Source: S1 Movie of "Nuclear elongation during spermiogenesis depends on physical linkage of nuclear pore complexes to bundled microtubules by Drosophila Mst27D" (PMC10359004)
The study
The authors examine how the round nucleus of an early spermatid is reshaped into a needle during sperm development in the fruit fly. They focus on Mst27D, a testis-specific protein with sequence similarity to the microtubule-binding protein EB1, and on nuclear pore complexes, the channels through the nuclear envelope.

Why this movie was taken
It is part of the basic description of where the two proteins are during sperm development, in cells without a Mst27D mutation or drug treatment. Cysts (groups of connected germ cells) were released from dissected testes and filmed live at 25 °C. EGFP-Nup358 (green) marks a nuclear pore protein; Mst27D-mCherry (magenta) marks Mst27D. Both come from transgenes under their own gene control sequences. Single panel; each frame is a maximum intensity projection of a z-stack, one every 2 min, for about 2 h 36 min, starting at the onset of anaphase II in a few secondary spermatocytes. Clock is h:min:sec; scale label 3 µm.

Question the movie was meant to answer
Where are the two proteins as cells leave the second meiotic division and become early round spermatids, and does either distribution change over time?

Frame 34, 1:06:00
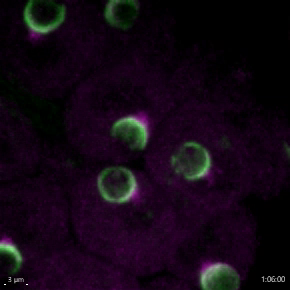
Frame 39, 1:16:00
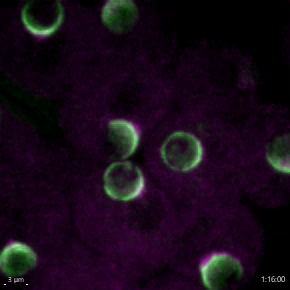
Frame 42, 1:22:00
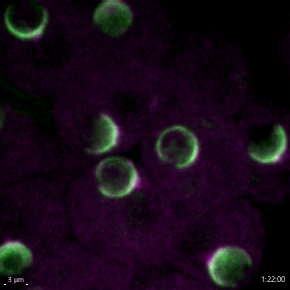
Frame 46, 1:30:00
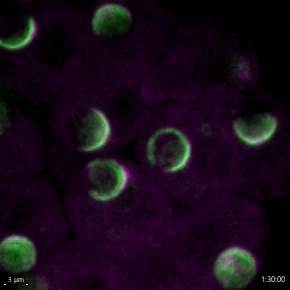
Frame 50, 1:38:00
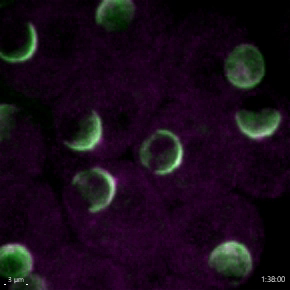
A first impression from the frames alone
Mst27D coats the pore cap after the cap has formed, spreading from the centrosomal contact. In the upper central cell the Nup358 cap exists by 0:56-1:02 while Mst27D is mainly a patch at its rim. A thin Mst27D line along the cap is clear only later, and gains on Nup358 after about 2:10. Cap ends often look Nup358-rich with little Mst27D, while the apex carries both. The order appears to be centrosomal Mst27D, then pore cap, then cap-wide Mst27D. Inference: cap-wide Mst27D may be recruited by dense pores rather than cluster them, even if centrosomal microtubules orient the cap. A weak layer could have been hidden beside the bright patch at first.

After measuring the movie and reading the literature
Mst27D lines the envelope before pores form caps
In newly formed fly spermatids, Mst27D already lines the nuclear envelope beside its bright centrosomal patch before the pores visibly form a cap (6 of 6 nuclei measured), so the proposed 'cap first, Mst27D coat later' order is not seen, and the source paper already reports that caps form normally without Mst27D.

Two limits first. The decisive tests (3D ratios, Nup358 removal in spermatids) cannot be run on one projected movie, and one measurement partly favours the first reader: on the side of the nucleus far from the centrosome, Mst27D lags the pores in some nuclei.

The first reader proposed centrosomal Mst27D, then a pore cap, then a Mst27D coat recruited by the dense pores. The coat does not come after the cap. In the red channel alone, thin arms run along both flanks of the upper central nucleus by 0:42-0:54, before its cap shape at 0:56-0:58. That is the one nucleus in which I timed cap onset, and its flank red/green ratio shows no step there (0.34, 0.42, 0.35, 0.41 at frames 22, 28, 30, 32). Flank red exceeded cytoplasm by more than 10 units in every frame measured at 0:42-0:54 in 6 of 6 nuclei, against 5.1 for the 95th percentile of random cytoplasmic circles.

The far side is mixed. Only the lower central nucleus has a secure early closed red ring; the right and top-middle nuclei are near the null limit. At matched green the far ratio then rises in 3 of 6 nuclei and not in the other 3. Gradual spread from the patch is therefore plausible, but on closed outlines. These could partly be caps seen end-on, since green is already unequal.

The coat looks late because the patch outshines it, and because the whole field brightens between frames 31 and 36. The ratio rises in 5 of 5 tracked nuclei. Late on, green falls in 4 of 5 while red rises in 2, so green loss explains the gain only in part. Bleed-through is at most about 0.1.

Cause is untested here. The paper answers it: polarization is reported normal in Mst27D mutants, and unaffected by demecolcine or spag4 loss, which also argues against centrosomal microtubules orienting the cap. The mutant frames displayed begin with caps already formed (Fig 6E). Nup358 degradation removes Mst27D from the spermatocyte envelope, and Mst27D redistributes around that envelope over tens of minutes. S6A shows both proteins through polarization. The transgene type used is expressed too early, so this timing is not that of endogenous Mst27D.

No other opened movie covers the stage. The nearest paper is the source itself; a ratio curve and the far-side lag are all that is left as new, and both are minor and confounded.

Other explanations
1. Cap-wide Mst27D arrives only after the cap forms (first reader): about 5%. For: visibility improves after 1:06. Against: flank layer earlier in 6 of 6 nuclei, no step at onset in the one timed nucleus; whole-field brightening explains the visibility.
2. Mst27D spreads from the patch along still-closed pore envelopes as asters fade: about 50%, and compatible with the best explanation. For: far R/G rises in 3 of 6 nuclei. Against: no rise in the other 3; rotation, the brightness change and new synthesis are not separated.
3. Early rim is bleed-through or chroma blur: about 4%. Against: R/G at equal green ranges from below 0.1 to above 0.3.
4. Closed rings are caps seen partly end-on: about 25% for the lower central and right nuclei. For: green is already unequal round the ring. Red would still already be on those caps.
5. Mst27D clusters the pores: under 3%. Against: the mutant result stated in the text.

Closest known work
PMC10359004 (source, opened) is nearest: same movie, same colocalization, and the same conclusion that Mst27D is not needed for polarization. What is left is only a ratio curve and the far-side lag in some nuclei. PMC13142455 (2026 preprint, passages opened): Nup133 and Nup107 form a crescent in round spermatids and pores recruit dynein; the word search returned no Mst27D timing. PMC8563290 (opened by word search only): no match for nuclear pores. PMC11423811 and PMC5004606: abstract openings only.

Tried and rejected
Circle fits on the upper central nucleus after about frame 40 and on the lower-right one (bad fits), replaced by masks. Crosstalk from the dim green band (too few pixels or contaminated) and from whole-frame percentiles (cytoplasm not subtracted). My first wording, a red ring round most of the right nucleus and a late gain mostly from green loss everywhere: narrowed after a check. S3 and S6 movies as replicates: wrong marker or stage.

